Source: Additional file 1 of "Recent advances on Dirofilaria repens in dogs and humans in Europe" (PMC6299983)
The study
A review of Dirofilaria repens, a mosquito-transmitted nematode whose adults live under the skin of dogs and other carnivores and which can also infect humans. Females release larvae called microfilariae, which circulate in the host's blood and are taken up by mosquitoes. The review covers distribution, vectors, disease, diagnosis and treatment.

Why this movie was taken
It accompanies the section on diagnosis in dogs, where infection is often diagnosed by seeing and identifying microfilariae in blood. It shows a direct blood smear from a dog with a live D. repens microfilaria, in a single panel under a light microscope. The paper mentions no stain, fluorescent marker or treatment for this movie. Magnification, frame rate and real time are not given, and there is no scale bar or clock. For rough scale, the paper gives a mean size of 300–370 µm by 6–8 µm for D. repens microfilariae in general, noting that size varies with collection and fixation method.

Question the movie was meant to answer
What does a live D. repens microfilaria look like in a direct blood smear, and how, if at all, does it move?

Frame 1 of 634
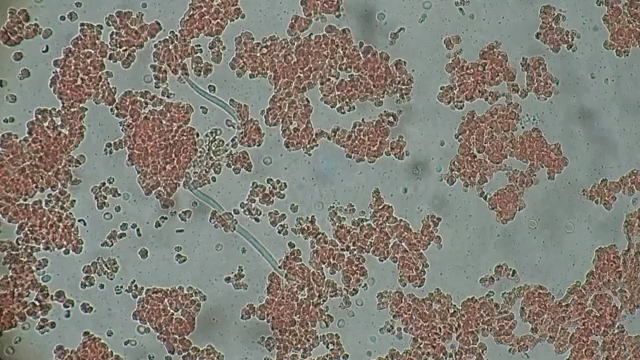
A Dirofilaria repens microfilaria, the first-stage larva that an adult female releases and a mosquito must swallow for development to continue, lies here among a dog's blood cells. In nematodes generally, longitudinal muscles bend the body against pressurised internal tissue and an elastic cuticle, so alternating contractions send waves along the worm. D. repens microfilariae are known to lack a sheath, leaving the cuticle in direct contact with the plasma. The movie asks how such a living larva moves.

At this moment the larva is threaded through clumped erythrocytes, with two smooth, gently curved, translucent stretches emerging between the clumps. They probably belong to one worm whose middle is hidden by cells, though a second larva cannot yet be excluded. The body is about as wide as a single red cell, which fits the known 6–8 µm, and neither end can be identified with confidence, so head and tail are unassigned. The red cells have gathered into dense islands separated by plasma, with a few single cells and pale, ghost-like rings between them; clumping could reflect smear preparation or agglutination. These clumps will act as both obstacles and markers of any force the larva exerts. One frame cannot show whether it is moving.

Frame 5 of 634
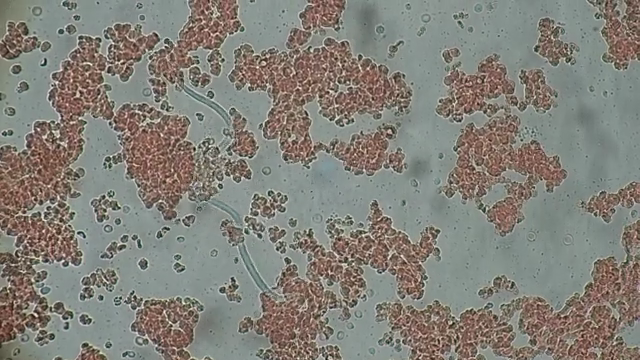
The larva is alive and bending actively. Its lower stretch goes from almost straight to a pronounced S-like curve, and the part emerging from beneath the cells shifts away from the large erythrocyte clump. The whole field drifts slightly, but the drift carries all the clumps together and cannot explain this change of shape. Probably longitudinal muscles are shortening on one side of the body and then, farther along, on the other, the basis of a travelling wave, although so short an interval does not establish which way it runs.

The upper stretch also bows more strongly, and a section now shows beyond its neighbouring clump, turning back toward the pale cells. This strengthens the one-worm reading. The small group of red cells lying on the lower stretch swivels with it, and the pale cells are displaced, so the larva's force reaches its surroundings. The larger clumps largely hold their shape. Net forward travel is not yet evident.

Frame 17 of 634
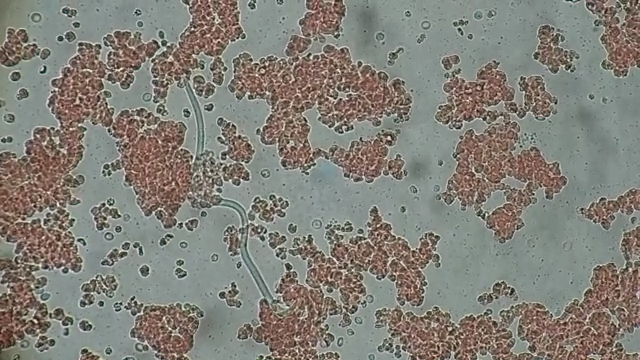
The larva redistributes its bends while its body stays threaded through the same clumps. Its upper stretch loses the strong bow, pulls clear of the small erythrocyte group beside it and runs almost directly into the pale cells. Meanwhile the lower stretch sharpens to nearly a right angle, then relaxes into a rounded curve as its far portion swings sideways and back. Longitudinal muscles probably relax in one region as those on one side of another shorten. The order would fit a bend passing from the upper stretch to the lower, but the pale cells hide the middle, and slack sliding through them could look the same.

The body now enters the pale aggregate from above and leaves below, further favouring a single worm. Both outer stretches still disappear into the same erythrocyte clumps, so this is vigorous bending without clear net travel. The clumps may hold the body, though both ends remain hidden.

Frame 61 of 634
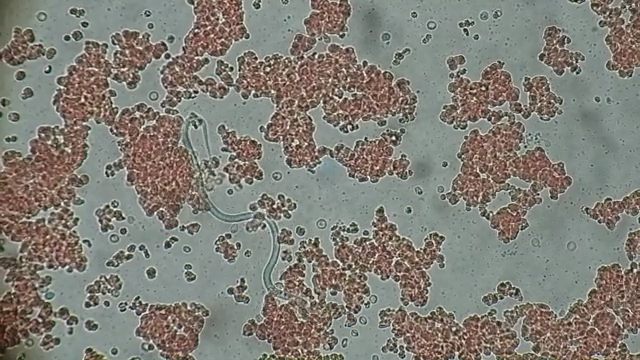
The larva has freed one end, which now lashes through the plasma. The upper end slips out of its erythrocyte clump, curls into a hook, swings to one side and then the other, and finally folds back in a hairpin. It tapers to a thin tip, so it is probably the tail; *D. repens* microfilariae are known for a blunt head and a sharp, thread-like tail (PMC3933376). The head would then lie toward the lower clump, still hidden. The body can be followed through the pale cells, effectively settling that this is one worm.

Below the pale cells, bends now travel toward the free end, weakening my earlier suggestion of upper-to-lower travel. A single cell riding on the lower body starts close to the crest of one bend and ends about four body widths headward of it, while a new bend rises between that cell and the hidden end. Muscle waves running tailward would push the larva head-first, which may be what drew the tail out of its clump, although the riding cell could also have slipped along the cuticle. The lower end stays in its clump, so the larva still thrashes largely in place. It loosens the clump it left, while a few cells stay with the tapering part, caught or stuck.

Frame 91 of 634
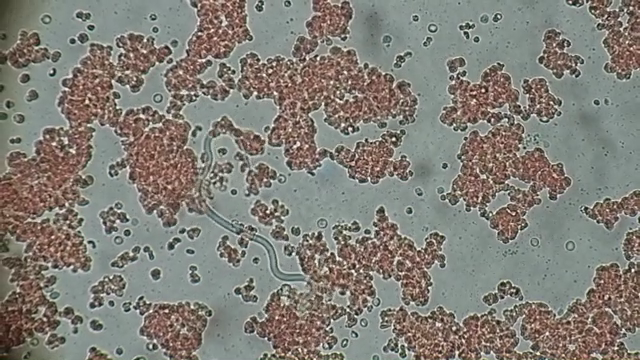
The larva now turns its bending against the surrounding cells, prying and dragging erythrocyte clumps without clearly travelling. Its free, probable tail end unfolds from the hairpin, sweeps into the small neighbouring clump and hooks around it. That clump is swivelled and drawn out toward the larva, suggesting that cells adhere to one another, and perhaps to the unsheathed cuticle.

Below the pale cells, a bend first shifts toward the tail while the body nearer the hidden end straightens. A new curve then appears beside the lower clumps, as expected if muscle waves start near the presumed head and run tailward. Afterward, that curve shifts little while the middle nearly straightens, so propagation is uneven. As the lower body swings, plasma opens between two previously touching clumps. The group at the middle bend also splits, leaving several red cells riding on the worm. The presumed head remains hidden, so its identity is still unconfirmed.

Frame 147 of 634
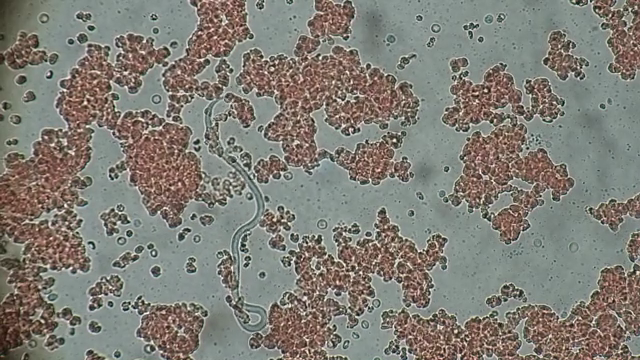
The larva breaks its two main holds: its presumed head comes out of the lower erythrocyte clump, and its middle slips out of the pale cells. First, deep S-bends build in the lower body, with the far end still in the clump. That end then curls out beside the clump and folds into a hairpin, while the middle pulls free and leaves the pale cells against their large neighbour.

Measured against the red cells riding on the lower body, the bends now seem to pass toward the presumed head, opposite to the earlier tailward shift. A reversed muscle wave would push the larva tail-first and could have withdrawn the buried end; sliding of the attached cells is an alternative. The tail still works its small clump, dragging it away and back, and keeps cells along its length. The larva has shifted sideways more than it has advanced. The exposed end is partly covered by cells, so its identity as the head remains unconfirmed.

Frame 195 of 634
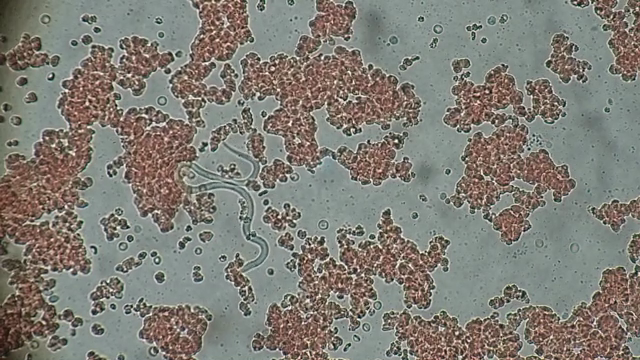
The larva folds itself into a tight hairpin and wedges the bend into the edge of the large erythrocyte clump. It first straightens, hooking its presumed head beside the lower clumps, then coils its tapering tail around the small clump. A new bend next forms behind the tail and presses against the large clump.

As this bend sharpens, the stretch between it and the tail lengthens while the stretch toward the presumed head shortens, and that end withdraws from the lower clumps. The bend is therefore shifting headward along the body, independent support for the reversed wave I suggested. Longitudinal muscles probably contract in sequence from the tail while the clump supplies a firm surface to push against, though the worm could also simply be sliding round a pinned bend.

The tail slips out of its adherent red cells, leaving them as a strand, so this attachment is reversible. The bare, thin tip supports its identity as the tail; the opposite end remains unconfirmed as the head.

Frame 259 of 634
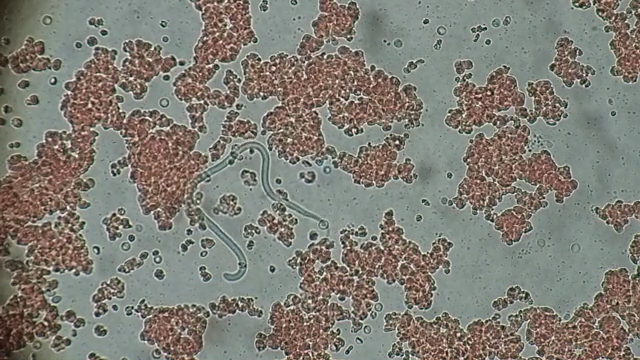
The larva opens its hairpin and brings both ends into plasma, which gives the best evidence yet for its orientation. The presumed head slips from its red-cell strand and is broad and rounded, while the opposite end narrows to a fine tip. This contrast matches the blunt head and slender tail known for *D. repens*, so the earlier assignment is now well supported, although no internal landmarks are resolved.

As the hairpin releases, the body nearly unfolds. The head swings to the nearby small clump, then back to the strand, which it hooks, turns and leaves behind. Meanwhile the tail sweeps beneath the upper clump and folds back before extending again. Probably the muscles on opposite sides exchange contraction and relaxation, aided by elastic recoil. A row of red cells comes off the headward body, again showing that attachment is reversible. The middle returns to the large clump's edge, so even with both ends free the larva mainly thrashes in place; wave direction is unclear here.

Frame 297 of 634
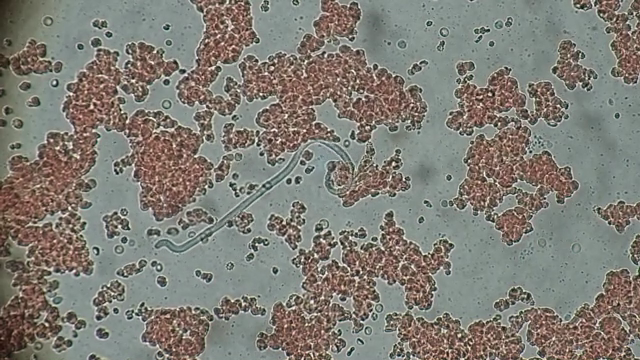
The larva opens out, pushes its tail into a new erythrocyte clump and now seems to draw its body after it, tail-first. The tail first swings up into the plasma gap beneath the upper clump, while the head slides along the lower edge of the large clump, where some red cells come away. Two neighbouring bends in the middle then shift headward as the tailward body straightens. This fits the reversed muscle wave suggested earlier, although passive unfolding could contribute.

Next the tail enters the clump and coils within it, distorting its cells, while plasma opens between that clump and its upper neighbour. Meanwhile the head retreats toward the tail by several body widths and the long middle stretch leaves the large clump. The coil probably acts as an anchor, so "thrashing in place" no longer fully describes the movement: this is a short backward shift, though not yet sustained travel. Some red cells at the middle bend are also left in plasma, showing again how loosely they were held.

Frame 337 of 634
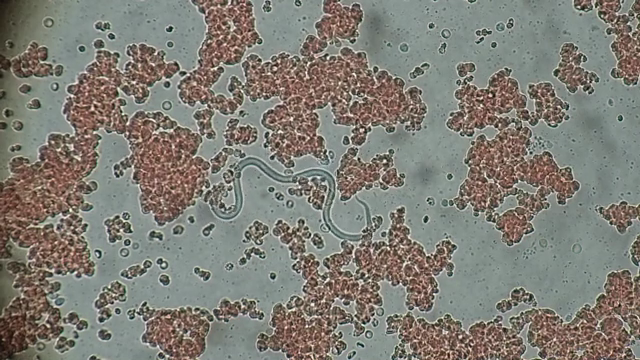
The larva now runs a clear train of bends from tail to head, the most wave-like movement so far. Its tail coil opens into a wide loop, crosses beneath the headward body and pulls away, leaving red cells torn from the clump near its middle. The tail then sweeps into the plasma and probes the lower clump, where its fine tip curls back out. Behind it, successive curves shift headward along the body until the larva forms a series of alternating bends.

This is stronger support for a reversed muscle wave, with opposing longitudinal muscles probably activated in turn from the tail. The order of the bends is hard to explain by passive unfolding alone. Because the headward shift continues after the coil lets go, the coil is not needed as an anchor for it. The body appears to slip tail-first by only a few widths, so much of the work still goes into bending. The head meanwhile gathers red cells and becomes hidden among them.

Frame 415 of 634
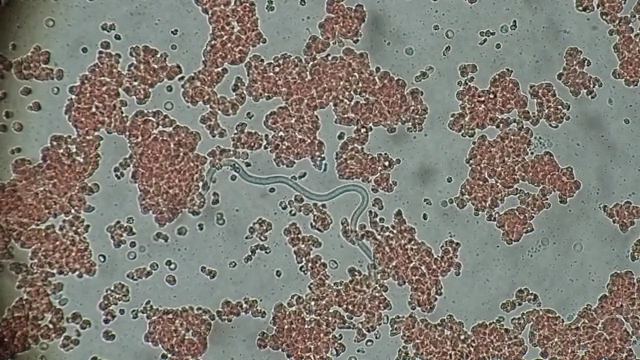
The larva keeps sending bends from tail to head, yet gains little ground, spending much of its effort prising cells apart with its tail. Early on, several neighbouring curves shift headward together as a new one appears near the tail, extending the evidence for a reversed muscle wave. Mid-interval the shape nearly simplifies to one broad arch before alternating bends return, so the rhythm is probably irregular, or some muscle regions briefly relax together.

The fine tail folds back along the lower clump, straightens into it, loops at its edge and then pushes in. By the end plasma separates parts of that clump, with the tail lying along the breach. The head briefly emerges blunt and bare, supporting its identity, then returns beside the large clump.

Because the head does not follow the tail, the earlier tail-first slip has not become sustained travel. Probably the thin plasma and loosely held cells yield too easily, so waves become slip and cell displacement.

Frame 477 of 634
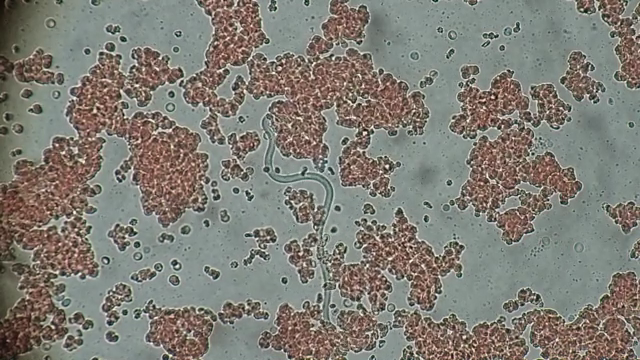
The larva reverses its tail within the lower cells and drives it down a new path, splitting the clump while its head ends up far from the tail. It first unbends along its middle, then folds deeply, drawing the blunt head clear of the large clump. The fine tail doubles back among the red cells, pulling some into strands, before swinging round and pushing into the clumps below.

The hairpin then moves headward: the thin tail stretch beyond it lengthens, and by the end a long, nearly straight stretch runs down a cleft between separated cell groups. This again fits a reversed muscle wave, with longitudinal muscles probably contracting in sequence from the tail, while flanking cells may give the body something to brace against.

The tailward body does follow the tail into the cleft, a local tail-first advance. The head, however, hooks tightly, then swings up beside the upper clump, so the larva mainly extends across the gap rather than travelling as a whole.

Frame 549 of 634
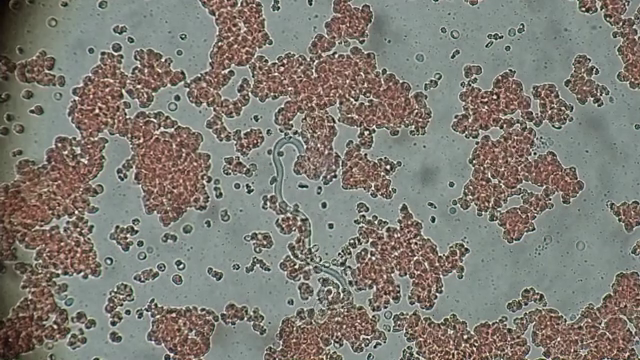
The larva stays stretched across the plasma gap, tail among the lower cells and head against the upper clump, and bends hard without leaving either. Its previously straight tailward stretch buckles into alternating curves, and as new ones form near the tail several neighbouring curves shift headward. This again fits a reversed muscle wave, although the sequence blurs later. The tail also bores sideways through the lower clump: about midway, its bare, thread-like tip comes out into plasma on the far side and sways there before drawing back in. So fine a tip, far narrower than the body, supports its identity as the tail, and it shows that the loosely held red cells can be pierced as well as dragged.

The head shifts back and forth at the upper clump and finally hooks into it, drawing out the lower lobe and opening plasma beside it. With both ends lodged among cells, much of the muscle force probably goes into deforming the surroundings. The tailward body first pushes the cells flanking the cleft aside, then swings back through the small groups, drawing red cells into strands. The cleft closes as the lower groups rejoin, perhaps because the erythrocytes adhere again after being parted, or because the body pushes them together. The tail-first advance seen earlier has therefore not become travel of the whole worm.

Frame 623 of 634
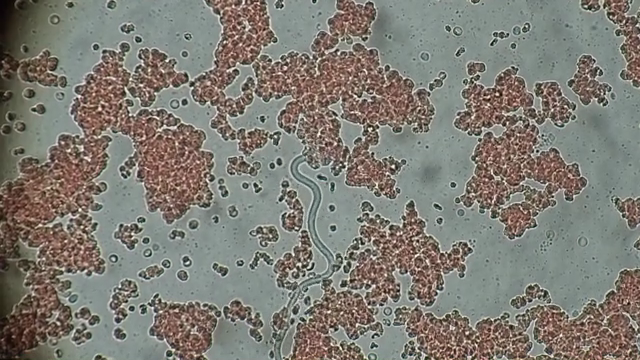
The larva drives bends headward again and pushes its tail deeper among the lower red cells, while its head stays in the same neighbourhood. It first pulls its body clear of the small cell groups it had been dragging, and its tail sweeps sideways, loops through loose cells, then unwinds into the lower clump's edge. From there, new curves arise near the tail as older ones shift toward the head in sequence, among the clearest evidence here for a reversed muscle wave.

The head leaves the upper clump, touches the small group beside it, then hooks back, so it is not firmly held there. By the end the tailward body lies along a reopened plasma channel and reaches the edge of view, where the tip can no longer be followed. This is probably a further tail-first extension, with some slip, since the head retreats little. In this thin smear, the larva remains vigorous but makes little net progress, mostly rearranging cells.

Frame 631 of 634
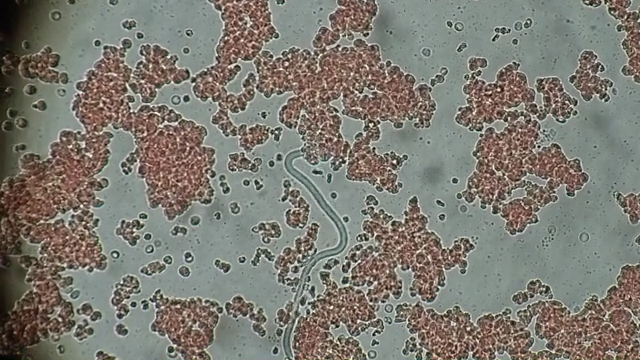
The larva straightens the body between its two main bends and shifts the lower one headward, while its head stays hooked at the upper clump. The bend beside the lower clump moves a few body widths headward, leaving behind small groups of red cells it had been touching. It first relaxes to about half its angle, then tightens again until it is as sharp as before. Ahead of it, one shallow curve slides toward the head and fades while its opposing curve flattens, so the body between the hook and the lower bend becomes nearly straight. This adds modest support for a reversed muscle wave. The fading curves probably reflect relaxation of the longitudinal muscles there, perhaps with cuticle recoil, while muscles on one side contract again at the lower bend.

The tailward body still runs down the plasma channel and out of view, swinging sideways against the flanking cells, but the head does not follow, so no net travel is evident. More distant clumps hold their shape, showing how local the larva's force is. The larva is still actively bending near the movie's end, having mostly thrashed and displaced cells rather than crossed the smear.

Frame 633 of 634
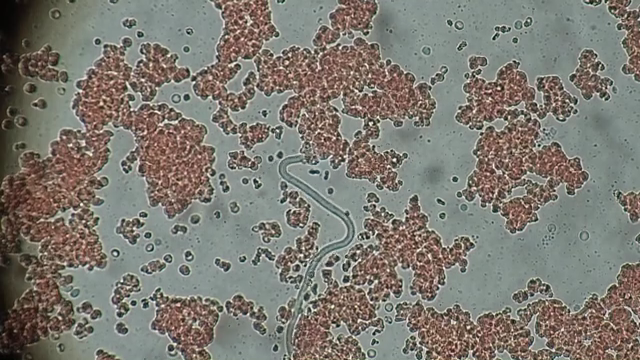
The larva keeps deepening the two bends at either end of the stretch that had just straightened, while that stretch itself stays nearly straight and swings more oblique. The hook beside the upper clump moves outward, and the opposing curve below it bulges a little farther the other way. Longitudinal muscles on opposite sides are probably shortening at these two neighbouring bends, so the straight stretch between them is part of the bending cycle rather than a sign of activity running down.

The interval is too short to tell a small step of the tail-to-head wave from local sharpening of both bends. A little more of the headward body shows past the hook, perhaps drawn from the clump's edge. The tailward body barely shifts in its channel, and distant clumps keep their shape. The movie therefore ends with a vigorous larva that bends continually, pushes cells aside locally and makes no sustained progress.

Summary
A microfilaria bends its body with longitudinal muscles that probably work against internal pressure and an elastic cuticle. The movie has no clock, so times are frame numbers. At frames 1–17 the larva bent while threaded through red-cell clumps. By frame 61 its thin tail was free and lashing. By frame 147 its other end and its middle had pulled clear, and by frame 259 that end was visibly blunt, supporting its identity as the head.

Bends first shifted toward the tail (about frames 21–77), passing cells that rode on the body. From about frames 91–147 onward they mostly shifted toward the head. The clearest run is frames 327–363, when three neighbouring bends each moved headward by roughly nine or ten body widths, about a fifth to a quarter of the visible length. This suggests muscle waves that would push the larva tail-first. Tail-first extensions did follow (frames 259–297 and 415–477), and the tail split clumps, opened clefts and once pushed its thread-like tip right through a clump (frames 515–523). The body centre nevertheless moved only about a fifth of a body length between frames 259 and 363. The thin plasma and loose cells probably yielded, turning much of the effort into slip. The larva ended roughly reversed, with its tail now below and its head above, still vigorous at frame 633.

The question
The movie answers the question clearly for general appearance and movement, and partly for identification. The live larva is a slender, smooth, translucent worm about one red cell wide, with a blunt head and a fine, thread-like tail (frames 259, 281–297 and 515–523), as described for *D. repens* (PMC3933376). It moves by vigorous bending: S-curves, hooks, hairpins and coils (frames 5–61, 195 and 297–337). It drags, parts and pierces red cells but shifts only locally, without sustained travel across the field (frames 415–633).

The species name comes from the source. Internal landmarks and the absence of a sheath are not resolved, and without a scale or clock, absolute length and speed cannot be measured. The visible length is about 40 body widths, but published means for *D. repens* alone run from 369 by 9 µm (PMC3598535) to 360 by 6–7 µm (PMC3933376), so proportions do not settle the species. One larva among clumps may not be typical.

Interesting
First, bends ran tailward early and then mostly from tail to head. This could be a reverse program that withdraws a larva from obstacles, or a response to confinement. In *C. elegans*, different command neurons are active in forward and backward movement (PMC6145852); whether this larva has such a switch is unknown. I am confident in the direction at frames 327–363, moderately confident elsewhere, and unsure of the cause. Fast imaging with curvature tracking, in open plasma and in pillar arrays, would test this.

Second, red cells rode on the body and later came off, some as strands (frames 91–297). They may stick weakly to the cuticle, or be trapped and bound mainly to one another. I am confident of the transient association only. Washed larvae could be mixed with washed red cells, with and without plasma, and detachment measured under flow.

Third, groups of red cells parted by the larva came together again (frames 477–549). This fits reversible adhesion such as agglutination, though a smear artefact or the body pushing them together could look the same. My confidence in adhesion is low. Saline dispersion, a direct antiglobulin test and smears from uninfected dogs would help separate these.

